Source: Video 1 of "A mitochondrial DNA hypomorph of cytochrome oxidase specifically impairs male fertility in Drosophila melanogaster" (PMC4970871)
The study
The authors isolated flies carrying a single amino-acid change, G177S, in the mitochondrially encoded subunit II of cytochrome c oxidase (COII). They compare these flies with flies carrying wildtype mtDNA, testing fertility, lifespan, stress responses, enzyme activity, and sperm development and function.

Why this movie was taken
It is the wildtype-mtDNA reference for the sperm motility assay, from one representative w1118 male raised at 29°C. Unfixed seminal vesicles were dissected in PBS containing two mitochondrial dyes, sperm were extruded with a tungsten needle, and imaging began at once to limit hypoxia. Green is MitoTracker Green, a dye independent of mitochondrial membrane potential; red is MitoTracker CMXRos, which depends on membrane potential. Single panel, confocal with a resonant scanner; the printed clock runs from 0 to about 6.95 s. Scale bar 25 µm. The iSkysoft logo is a software watermark.

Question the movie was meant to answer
Do sperm from males with wildtype mtDNA move, and how, if at all, does movement relate to the dye each sperm carries?

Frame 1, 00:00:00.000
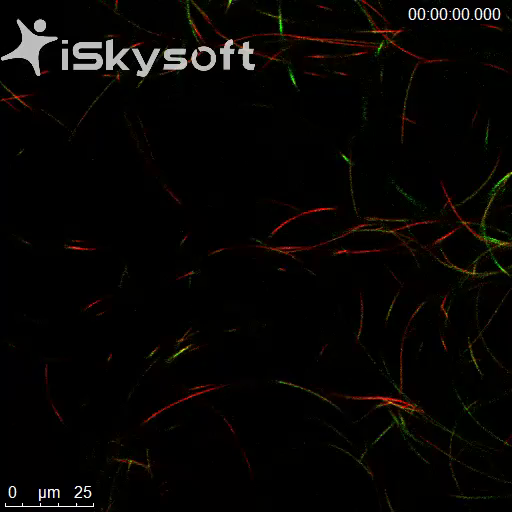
These are mature *Drosophila* sperm freed from the seminal vesicle, where males store them before mating. Each is known to be nearly 2 mm long and almost all tail, so this field, roughly 145 µm across, holds only stretches of tail, many cut short where they leave the optical section. Along the tail, mitochondrial derivatives, built by fusion of spermatid mitochondria, lie beside the axoneme, whose dyneins burn ATP to bend it. Both dyes therefore trace the tails as long filaments.

In working mitochondria, the respiratory chain, including the cytochrome c oxidase that contains COII, pumps protons and builds the membrane potential that can drive ATP synthesis. CMXRos accumulates with that potential, whereas MitoTracker Green marks mitochondria largely regardless of it. The test is whether wildtype sperm beat, and whether beating goes with CMXRos.

The population is mixed now: many tails are CMXRos-dominant, including smoothly arched ones, others carry both dyes, and a few stretches are mainly MitoTracker Green. Many mitochondria thus probably remain energized, while the last group may be depolarized, although uneven dye uptake or interaction between the dyes could also contribute. The curved tails could be caught mid-bend or simply lying curved; one frame cannot show which are moving.

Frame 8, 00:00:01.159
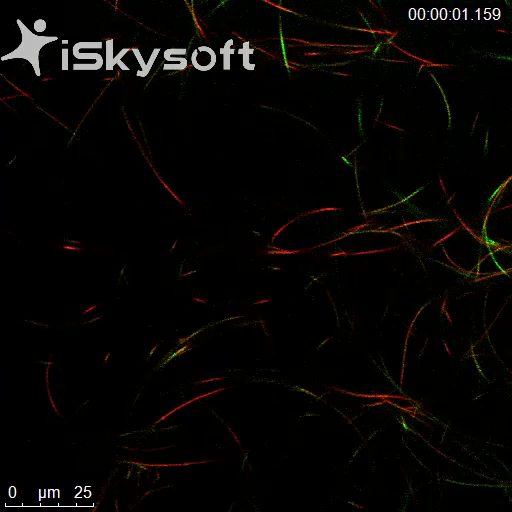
Some of these wildtype sperm are beating, since stretches of tail bend, shift or cross the optical section within fractions of a second. In the open area between the central and lower bundles, CMXRos-rich and dual-dye stretches appear, change angle and vanish. Below the lower arch a tilted CMXRos-rich tail shows at 0.19 and 0.39 s and then fades, while another, lower down, lengthens to about 22 µm by 0.58 s, shortens at 0.77 s and is long again by 0.97 s. Neighbouring tails hold their positions, which argues against stage drift or bulk flow. Axonemal dynein is probably driving this bending. Frames about 0.19 s apart are too sparse to give a beat frequency: the fastest tails from seminal vesicles are known to beat about 12 times a second (PMC9915733), roughly two beats per frame.

Other tails, including the arched CMXRos-rich one in the central bundle, move by only about 1 µm. Retained potential therefore does not guarantee visible beating; entanglement may hold some tails. Nor does low CMXRos mean stillness: the MitoTracker Green-dominant tail near the upper edge sweeps about 4 µm sideways and back, actively or tugged by neighbours, while bright stretches at the side tangle stay put. Tails that brighten have probably entered focus rather than gained potential.

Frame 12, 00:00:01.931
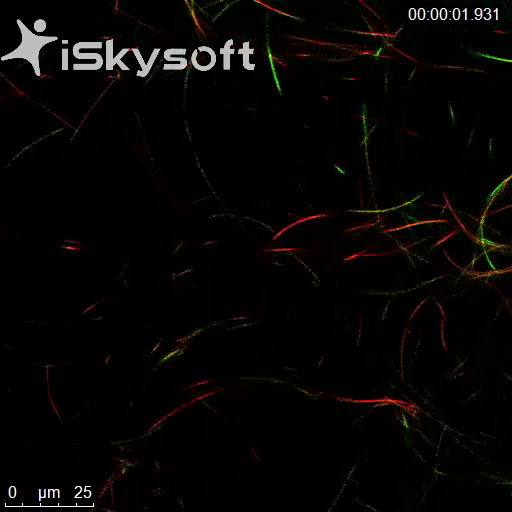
Wildtype tails keep beating, and the clearest movers carry both dyes or are CMXRos-rich. Just above the central bundle, a dual-dye stretch shortens, then lengthens and bends into a smooth curve by 1.931 s. A dual-dye tail crosses the top of the lower arch between 1.545 and 1.738 s, while a CMXRos-rich stretch comes and goes between the bundles. The arched CMXRos-rich tail still holds its place, so potential and visible bending remain imperfectly matched.

The bright MitoTracker Green-dominant tail near the upper edge does more than drift: its free end swings back and forth by a few micrometres between frames. Either its axoneme still has ATP, from residual respiration or glycolysis, or moving neighbours are tugging it. Another MitoTracker Green-dominant stretch, above the central bundle, seems to run into a dual-dye stretch. If this is one sperm rather than two aligned ones, dye balance varies along a tail, and a visible segment may not report the whole cell's state.

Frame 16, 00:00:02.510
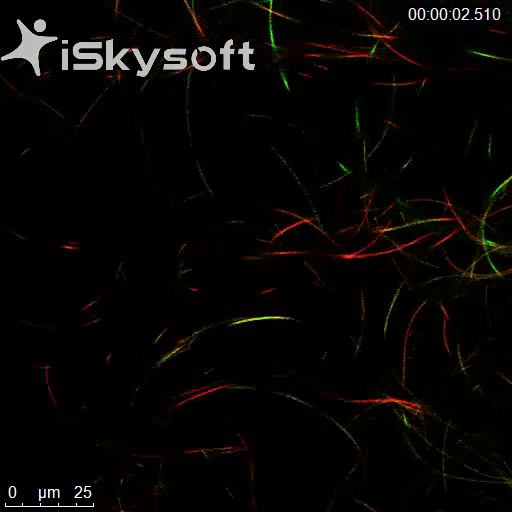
Wildtype sperm keep beating, and potential-rich tails again make many of the largest movements. Below the lower arch, a CMXRos-rich tail that lay along nearly the same line until 1.738 s, and had dropped out by 1.931 s, is back at 2.124 s and now reaches about 35 µm in a shallow bow. By 2.510 s that bow has mostly left focus and a straighter strand just above it, faint at 2.124 s, has brightened. Two tail stretches therefore probably take turns in the optical section here, from two sperm or one that doubles back. The dual-dye curve above the central bundle shortens, lengthens and disappears, while another dual-dye tail comes into focus as a smooth arc between the bundles. Such curves fit dynein-driven bends, fuelled by ATP. The arched CMXRos-rich tail still holds, although another now crosses it.

The MitoTracker Green-dominant tail near the upper edge shows as two pieces at 2.124 s, when its tip lies about 5 µm farther out than at 1.931 s, and the tip is back about 4 µm by 2.317 s. It therefore also moves in depth, actively or by tugging. The other such stretch slides sideways out of line with its dual-dye partner, which weakens the one-sperm reading.

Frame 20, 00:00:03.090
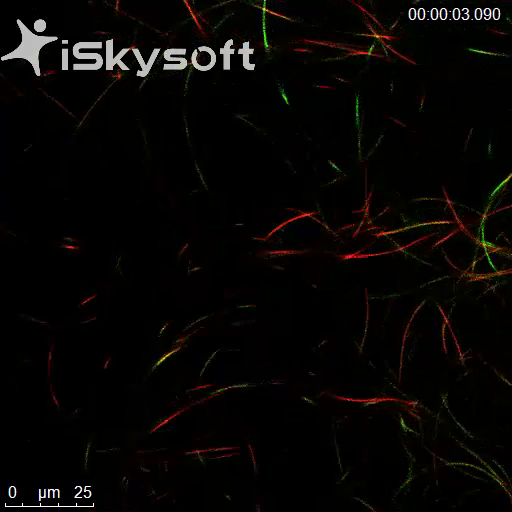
Wildtype sperm go on beating, with both dual-dye and CMXRos-rich tails moving through the thin optical section. Between the bundles, the bright dual-dye arc shortens by 2.703 s and is gone by 2.897 s, when a gently bowed CMXRos-rich stretch lies nearby; that too is gone by 3.090 s. Axonemal bends probably carry successive tail stretches in and out of focus, so these losses need not mean lost potential. At the lower arch, a dual-dye curve brightens, then largely leaves focus.

Below it, the bowed CMXRos-rich tail is long again by 2.897 s, with the straighter strand above it, and by 3.090 s both show only as short, nearly parallel stretches. Either two sperm lie here or one doubles back.

Near the upper edge, the MitoTracker Green-dominant tail leaves focus almost completely at 2.703 s, is back as one stretch at 2.897 s, then splits with a wide gap, its tip about 5 µm farther along. A dye largely independent of potential should not vanish and return this fast by a change in the mitochondria, so the tail is moving in depth. Active bending and passive tugging remain indistinguishable. The arched CMXRos-rich tail shifts sideways by little more than 1 µm.

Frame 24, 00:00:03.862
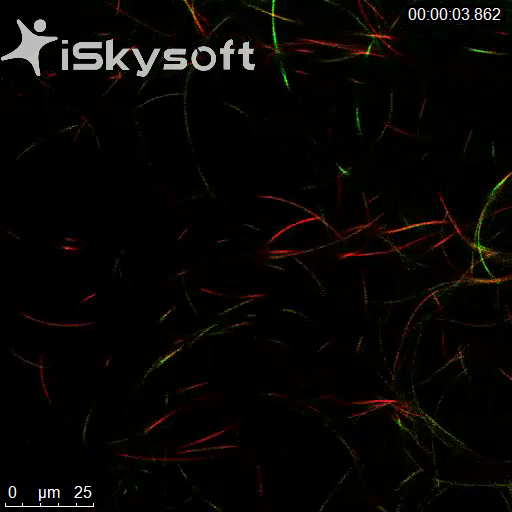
Wildtype sperm keep beating, with large movements in both CMXRos-rich and dual-dye tails. Between the bundles, a CMXRos-rich stretch appears by 3.283 s, is gone at 3.476 s and is back by 3.862 s, when dual-dye tails lie just below it as long, smooth curves. The CMXRos-rich part of the lower arch, about 30 µm long at 3.476 s, shrinks to about 9 µm by 3.669 s, just as a dual-dye tail beyond its far end lengthens into a smooth curve of about 35 µm, largely faded by 3.862 s. Different stretches probably enter focus as the tails bend. Below the arch, CMXRos-rich tail spreads into three strands, so the two seen earlier were not all the tail there; their number of parent sperm remains unclear.

MitoTracker Green-dominant tails move too. The one near the upper edge rejoins, its visible tip about 4 µm farther back, while another nearly vanishes at 3.669 s and returns within 0.2 s. That dye is largely independent of potential, so this flicker supports movement through focus, active or passive. The arched CMXRos-rich tail still holds while another curves across it, so high potential still does not predict visible bending.

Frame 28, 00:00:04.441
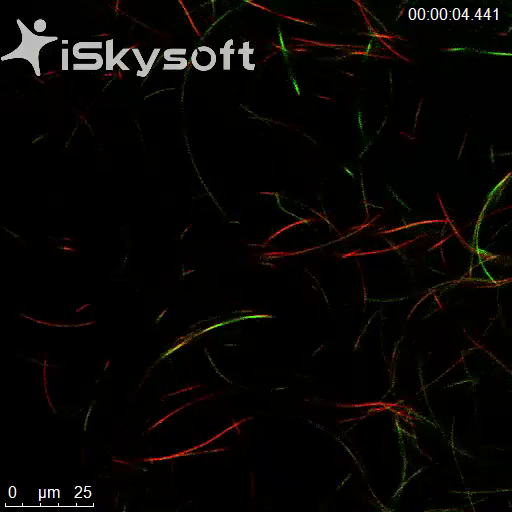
Wildtype sperm keep beating, and the largest movements again involve CMXRos-rich and dual-dye tails. Below the lower arch, the spread CMXRos-rich strands give way by 4.055 s to a bright smooth curve a little over 30 µm long, with a shorter strand still beneath it. The curve keeps nearly the same shape to 4.441 s, along a line where a similar tail lay at 0.19 to 0.39 s. Bending has probably brought a longer stretch into the optical section. The near-pause could mean that tails move in bouts or that this one is briefly restrained, but a fast beat sampled at nearly the same phase would look equally still.

Between the bundles, the dual-dye tails appear as faint separate strands at 4.248 s, then as a bright arc within 0.2 s. That is too fast for likely dye uptake and fits alignment in focus. The arc carries both dyes at one end but mainly MitoTracker Green at the other; overlapping sperm could explain this as well as uneven potential along one tail.

Near the upper edge, the MitoTracker Green-dominant tail breaks, rejoins and breaks again as its visible tip draws back about 5 µm and returns, while the arched CMXRos-rich tail still holds. Potential and visible movement therefore remain imperfectly matched.

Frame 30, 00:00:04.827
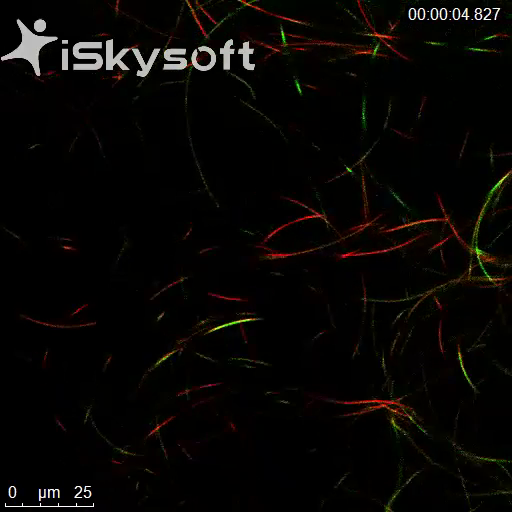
Wildtype sperm keep beating, and the near-pause below the lower arch ends: the long CMXRos-rich curve leaves focus by 4.634 s, with only faint, short strands in its place. Such a quick change fits bouts of bending, release from restraint or a fast beat falling out of step with the frames, while loss of potential is unlikely to clear a whole stretch so fast. A dual-dye curve beside it appears at the same time and stays.

Between the bundles, a CMXRos-rich stretch enters focus, then shifts about 5 µm and reverses its tilt by 4.827 s, probably as an axonemal bend passes along it. The arc below it shows a fainter parallel strand, then splits in two. The second strand favours overlapping sperm over uneven potential in one tail.

MitoTracker Green-rich tails move too: near the right-hand tangle, one with some CMXRos appears within 0.2 s, and the upper-edge tail splits again although its tip moves only about 1 µm, so here the change is mainly in depth. The arched CMXRos-rich tail still holds.

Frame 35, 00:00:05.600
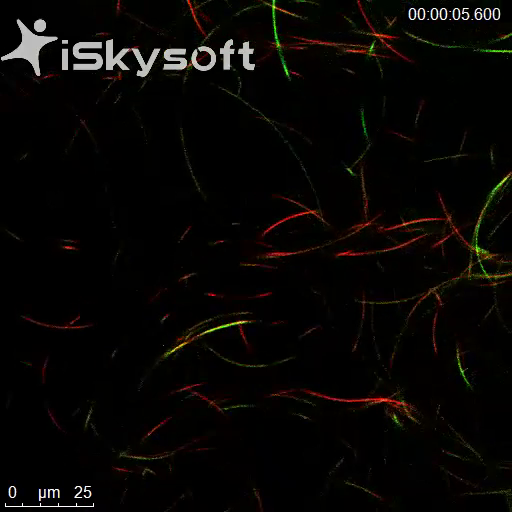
Wildtype sperm keep beating, now with clearer bend reversals. Between the bundles, the CMXRos-rich stretch tilts the opposite way by 5.021 s, levels at 5.214 s, leaves focus, then is back by 5.600 s as a shallow trough, if it is the same tail. Just below, a dual-dye trough about 25 µm long shows at 5.214 and 5.600 s, while an upward arch lies lower at 5.021 and 5.407 s. This alternation fits opposite phases of an axonemal wave, but it flips on every frame, so it could be a sampling pattern from a faster beat, or two sperm taking turns in focus.

The split arc above rejoins by 5.407 s, with both dyes along much of it and fainter parallel strands at 5.214 and 5.600 s, again favouring overlapping sperm.

Above the central bundle, a faint dual-dye tail comes into focus as a smooth curve about 40 µm long. The upper-edge MitoTracker Green-dominant tail becomes one stretch, its tip about 5 µm back, so tails with little CMXRos still move, actively or by tugging. The arched CMXRos-rich tail shifts sideways by about 2 µm between 4.827 and 5.021 s, then holds its new place.

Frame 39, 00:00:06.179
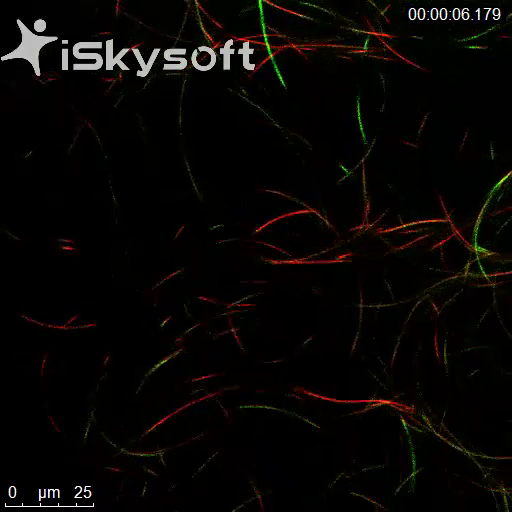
Wildtype sperm keep beating, and some tails now look rhythmic. Between the bundles, the CMXRos-rich trough is gone at 5.793 s, returns in nearly the same place at 5.986 s, then gives way to short stretches at 6.179 s, one tilted. With its earlier appearances, that is a return about every 0.39 s, but exactly two sampling steps; since seminal-vesicle tails are known to reach about 12 beats a second (PMC9915733), this is probably a sampling pattern rather than the axonemal beat. The dual-dye trough below drops out of it, suggesting that bends are irregular or tails shift depth.

The bright dual-dye arc dims and returns similarly, while a fainter parallel strand persists at 5.793 s; this independent behaviour strengthens the overlapping-sperm reading. In the central bundle, CMXRos-rich pieces join for one frame at 6.179 s into a straight stretch of about 26 µm.

Below, the CMXRos-rich part of the lower arch lengthens to about 25 µm, and a MitoTracker Green-dominant stretch of roughly 20 µm lies in focus at its far end. The upper-edge MitoTracker Green-dominant tail sweeps sideways by about 5 µm and partly returns, actively or by tugging. The arched CMXRos-rich tail shifts only slightly, so potential still does not predict visible movement.

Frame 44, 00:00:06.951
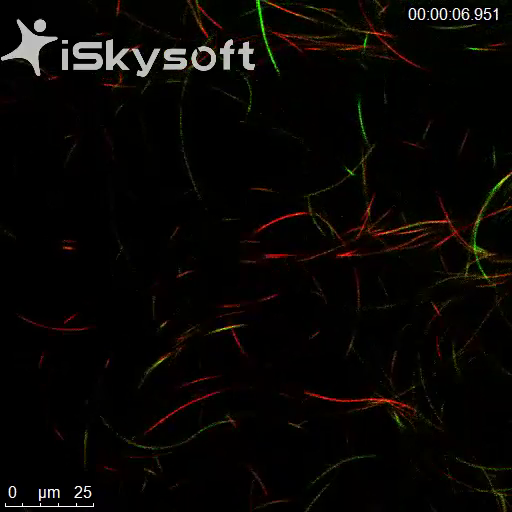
Wildtype sperm are still beating at the end of this roughly 7 s recording, with no obvious decline, so ATP supply probably still supports axonemal bending in many tails. Below the lower arch, a MitoTracker Green-rich trough with some CMXRos extends by 6.951 s into a smooth S-shaped curve about 40 µm long. Above the central bundle, another dual-dye tail lengthens and shows a sharp turn, unless two sperm cross there.

In the central bundle, CMXRos-rich stretches line up over about 45 µm at 6.565 s, when a 15 µm piece joins the row for a single frame; by 6.758 s only separate short pieces remain. They could be one tail bobbing through focus or several aligned ones. Between the bundles, two short CMXRos-rich stretches tilted toward each other show in most frames from 6.372 s, probably the two ends of the earlier trough with its middle out of focus, so the 0.39 s alternation does not continue. The bright dual-dye arc, missing since 6.179 s, is partly back by 6.951 s.

The upper-edge MitoTracker Green-dominant tip ends about 4 µm farther back, actively or by tugging, while the arched CMXRos-rich tail still holds. Potential-rich wildtype tails often move, but dye balance alone does not predict movement here.

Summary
Mature *Drosophila* sperm are mostly tail, with an axoneme running beside fused mitochondrial derivatives. Respiration builds the membrane potential that draws in CMXRos and can drive ATP synthesis; axonemal dyneins spend ATP to bend the tail. At 0 s the wildtype population was mixed: many tails were CMXRos-rich, others carried both dyes, and a few were mainly MitoTracker Green.

Tails were bending by 1.159 s and still moving at 6.951 s without obvious decline. Between the bundles, dual-dye tails formed a bright arc at 2.510 s, thinner curves at 3.862 s and a trough at 5.600 s. A tail below the lower arch kept its shape from 4.055 to 4.441 s, then left focus. Near the end, a MitoTracker Green-rich tail there formed an S-shaped curve. Other stretches barely bent. The arched CMXRos-rich tail stayed arched while shifting sideways within about 4 µm, and its visible near end reached about 5 µm farther by the last frame. Tails often passed through focus, so their disappearance need not mean lost potential.

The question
This movie answers partly. Wildtype sperm clearly move: compare tails between the bundles and below the lower arch at 2.510, 3.862, 5.600 and 6.951 s, while some neighbouring stretches stay put. Many of the largest movements involve CMXRos-rich or dual-dye tails, consistent with energized mitochondria supporting beating. The match is imperfect. MitoTracker Green-dominant signal is only about an eighth of the stained tail area, and it is no more stationary than the rest: about 54% of it still overlaps stained tail one frame later, against about 61% for the most CMXRos-rich signal. The arched CMXRos-rich tail bends little, while the MitoTracker Green-dominant tail near the upper edge sweeps over about 10 µm, actively or by tugging. Whole sperm cannot be followed, so no link between dye and motility is established. In the companion recording of one G177S male, about 80 to 90% of stained signal overlaps one frame later, so this assay does show still tails as still; one male of each type cannot establish an effect of G177S.

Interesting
1. A tail with little CMXRos moves near the upper edge throughout, partly as slow sideways sweeps over one to two seconds. *Drosophila* sperm can use both glycolysis and respiration (PMC11418169), so either might power it, or neighbours might pull it. I have low confidence that it beats by itself. Isolated sperm could be imaged quickly with TMRM, with respiration or glycolysis inhibited separately.

2. The arched CMXRos-rich tail shifts with little change of shape. It could be pulled by an out-of-focus part, or more of it may have entered focus, while its local axoneme is quiet or restrained. I am fairly sure of the shift, unsure of the cause. Tracking whole sperm in 3D, before and after separating tangles, would test this.

3. The tail below the lower arch seems to pause for about 0.4 s before leaving focus. Beating may come in bouts, perhaps through calcium or other axonemal regulation. But the fastest seminal-vesicle tails are known to beat about 12 times a second (PMC9915733), over two beats per frame, so sampling at a matching phase, or restraint, could mimic a pause. My confidence is low. Imaging single sperm at over 100 frames per second, with a calcium indicator, would separate these.

